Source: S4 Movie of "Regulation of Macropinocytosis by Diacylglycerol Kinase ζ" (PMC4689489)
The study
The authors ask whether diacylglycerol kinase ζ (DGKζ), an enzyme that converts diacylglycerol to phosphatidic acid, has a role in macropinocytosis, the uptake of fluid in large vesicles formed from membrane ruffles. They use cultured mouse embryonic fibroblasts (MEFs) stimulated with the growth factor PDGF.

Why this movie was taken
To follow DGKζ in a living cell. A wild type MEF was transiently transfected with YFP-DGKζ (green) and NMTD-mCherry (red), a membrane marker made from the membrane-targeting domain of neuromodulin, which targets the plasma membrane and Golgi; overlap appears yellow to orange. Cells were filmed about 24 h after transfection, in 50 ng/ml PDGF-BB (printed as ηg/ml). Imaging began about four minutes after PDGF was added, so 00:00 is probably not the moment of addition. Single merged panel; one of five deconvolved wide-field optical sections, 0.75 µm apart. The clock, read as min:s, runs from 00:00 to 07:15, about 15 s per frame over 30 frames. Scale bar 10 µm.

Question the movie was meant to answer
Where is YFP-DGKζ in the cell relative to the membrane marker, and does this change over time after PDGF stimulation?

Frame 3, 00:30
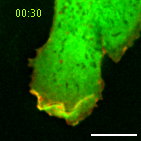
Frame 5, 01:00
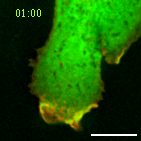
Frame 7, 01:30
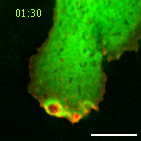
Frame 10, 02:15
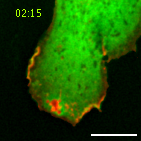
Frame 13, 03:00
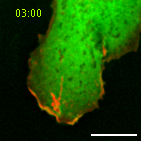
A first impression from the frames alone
The cup loses its YFP-DGKζ rim before its body disappears, while NMTD-mCherry fills the DGKζ-free space. Seen: at 01:30-01:45 YFP-DGKζ forms a broad rim, strongest toward the cell body, around a core about 2 µm wide. By 02:00 the rim is much weaker and by 02:15 only side patches remain, yet a DGKζ-free body about 1.5 µm wide is still there and now looks bright in the membrane marker. It becomes a beaded cluster at 02:30. Inference: DGKζ association ends around closure or early maturation, or a thick cytosolic wall thins as actin disassembles. The gain in marker suggests the body deflates and its membrane crumples into the optical section. Untagged YFP also brightens at cups in this study's control, so recruitment is not shown.

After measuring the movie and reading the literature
Macropinosome loses its DGKζ halo while membrane compacts
In one event in one cell, the bright enzyme halo around a newly forming fluid vesicle faded over about 45-60 seconds while the vesicle body was still there and its membrane drew together, but untagged fluorescent protein fades in the same way in a control cell, so the fading need not mean that the enzyme leaves the membrane.

A fibroblast stimulated with PDGF closes a ruffle at its front into a cup. At 01:30 to 01:45 YFP-DGKζ forms a broad halo around a dark core. The first reader's description holds for this one event in one cell. On the cell-body side the halo falls from 2.2 times the local lamella at 01:30 to 1.7, 1.4, 1.15 and 1.07 at 02:30, while a DGKζ-poor core of about 2-3 µm2 is still there at 02:15 and has broken up by 02:30. Cytosol reference, control spot and body sharpness stay steady, so bleaching and whole-field focus are not the cause.

The marker part needs a correction. NMTD in the core rises from 147 to 228, but the site gains none overall: above-background red falls by about a quarter as it contracts from 1.40 to 1.19 µm radius, with some clipped pixels. It spreads again at 02:45 as tubules extend. Membrane is gathered up rather than added. Deflation stays inference because fluid was not imaged.

Does DGKζ leave the membrane? The decisive tests, a volume marker in the same cell and a 3D stack, do not exist. The test that could be run speaks against a specific loss: with YFP alone, 3 of 3 sites in one cell lose their excess, 95th percentile 1.65 to 1.04, 1.75 to 1.11 and 2.08 to 1.10, with a vesicle still visible at two of them. The DGKζ site falls from 2.15 to 1.12 by the same measure. A shell measure does favour DGKζ, 2.18 against 1.36, so the comparison depends on method. The halo lies 0.66-1.1 µm outside the membrane peak on 17 of 17 rays, as expected of heaped cytoplasm. The rim's DGKζ/NMTD ratio even rises to 02:00 before it falls.

The source paper covers most of this. Fig 4D and E are this event at 01:45 and 02:00, and the text gives the cytoplasmic halo, its peak 15-20 s after ruffle closure, its variable decline, and the same halo with YFP alone. It plots no time course. By eye, Fig 4A-C match movie times 01:00-01:30 in outline but show thin hollow rings, so they appear to come from another section although the legend says one plane; the change from thin ring to broad halo between C and D may partly be a change of section.

Elsewhere, DAG in macrophage cups rises transiently after path-length correction, and new macropinosomes are squeezed as they lose actin. What remains new is only numbers for a described event.

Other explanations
1) Specific DGKζ release around closure (about 20%). For: higher shell-measured rim than YFP; Fig 4A-C thin DGKζ rings coinciding with NMTD; Fig 5 ratio skew. Against: 3 of 3 YFP-only sites lose their excess too; fixed-disc peak no higher than YFP; halo outside the marker; DGKζ/NMTD ratio rises until 02:00; n=1. 2) Rim left the optical section, as sole cause (about 8%). For: Fig 4A-C, matched by eye to 01:00-01:30, show thin hollow rings not seen at those times in the movie, so they appear to come from another section although the legend says a single plane. Against: surrounding focus steady, core sharp to 02:15, Fig 4D-E agree with the movie. A local height change of the vesicle is not excluded. 3) Bleaching, exposure or display scaling (<2%): reference flat. 4) Cup collapsed or reopened instead of closing: compatible with the main reading and untested without dextran; receding cups can form tubules (PMC8590015).

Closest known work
Nearest: PMC4689489 itself (opened): same event and direction; left as new are only the numbers for rim loss, membrane compaction and the matched YFP-only decay. PMC4310286 (opened, passages): in macrophages the DAG probe C1δ-YFP, ratioed to a free fluorophore for path length, peaks about 80 s after ruffle closure and is lower at the end of cup closure; same transient logic and the needed control, different probe and cell. PMC8590015 (opened, passages): new macropinosomes lose a dense actin coat while irregular and squeezed inward, SNX5 tubules later, receding cups can form tubules; same shape sequence, no DGKζ. PMC9203271, PMC9630563, PMC8203412 (search abstracts only): shrinkage by ion efflux, fragmentation into tubules, Rab10 tubules.

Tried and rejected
Net gain of membrane marker: not found, total does not rise although the core brightens, subject to clipping. Bleaching or field focus drift: rejected for these frames. DGKζ rim clearly stronger than YFP: not robust, holds for the shell measure only (a check v). Tip site in S4: 95th percentile 1.60 at 01:15 to 0.99 at 02:00, used only as a second fading site. Satellite vacuoles in S4: rim did not show a clean decline (90th percentile 1.34, 1.50, 1.33, 1.40, 1.43, 1.62, 1.12 from 02:00 to 03:30), but segmentation jumped to neighbouring dark areas and a new ruffle passed, so neither for nor against. First fixed-centre core search hit the cell edge. S5 right vesicle, frames 1-4: segmentation moved between vesicles, so cluster values are used. S2: 12 frames at too low a zoom.

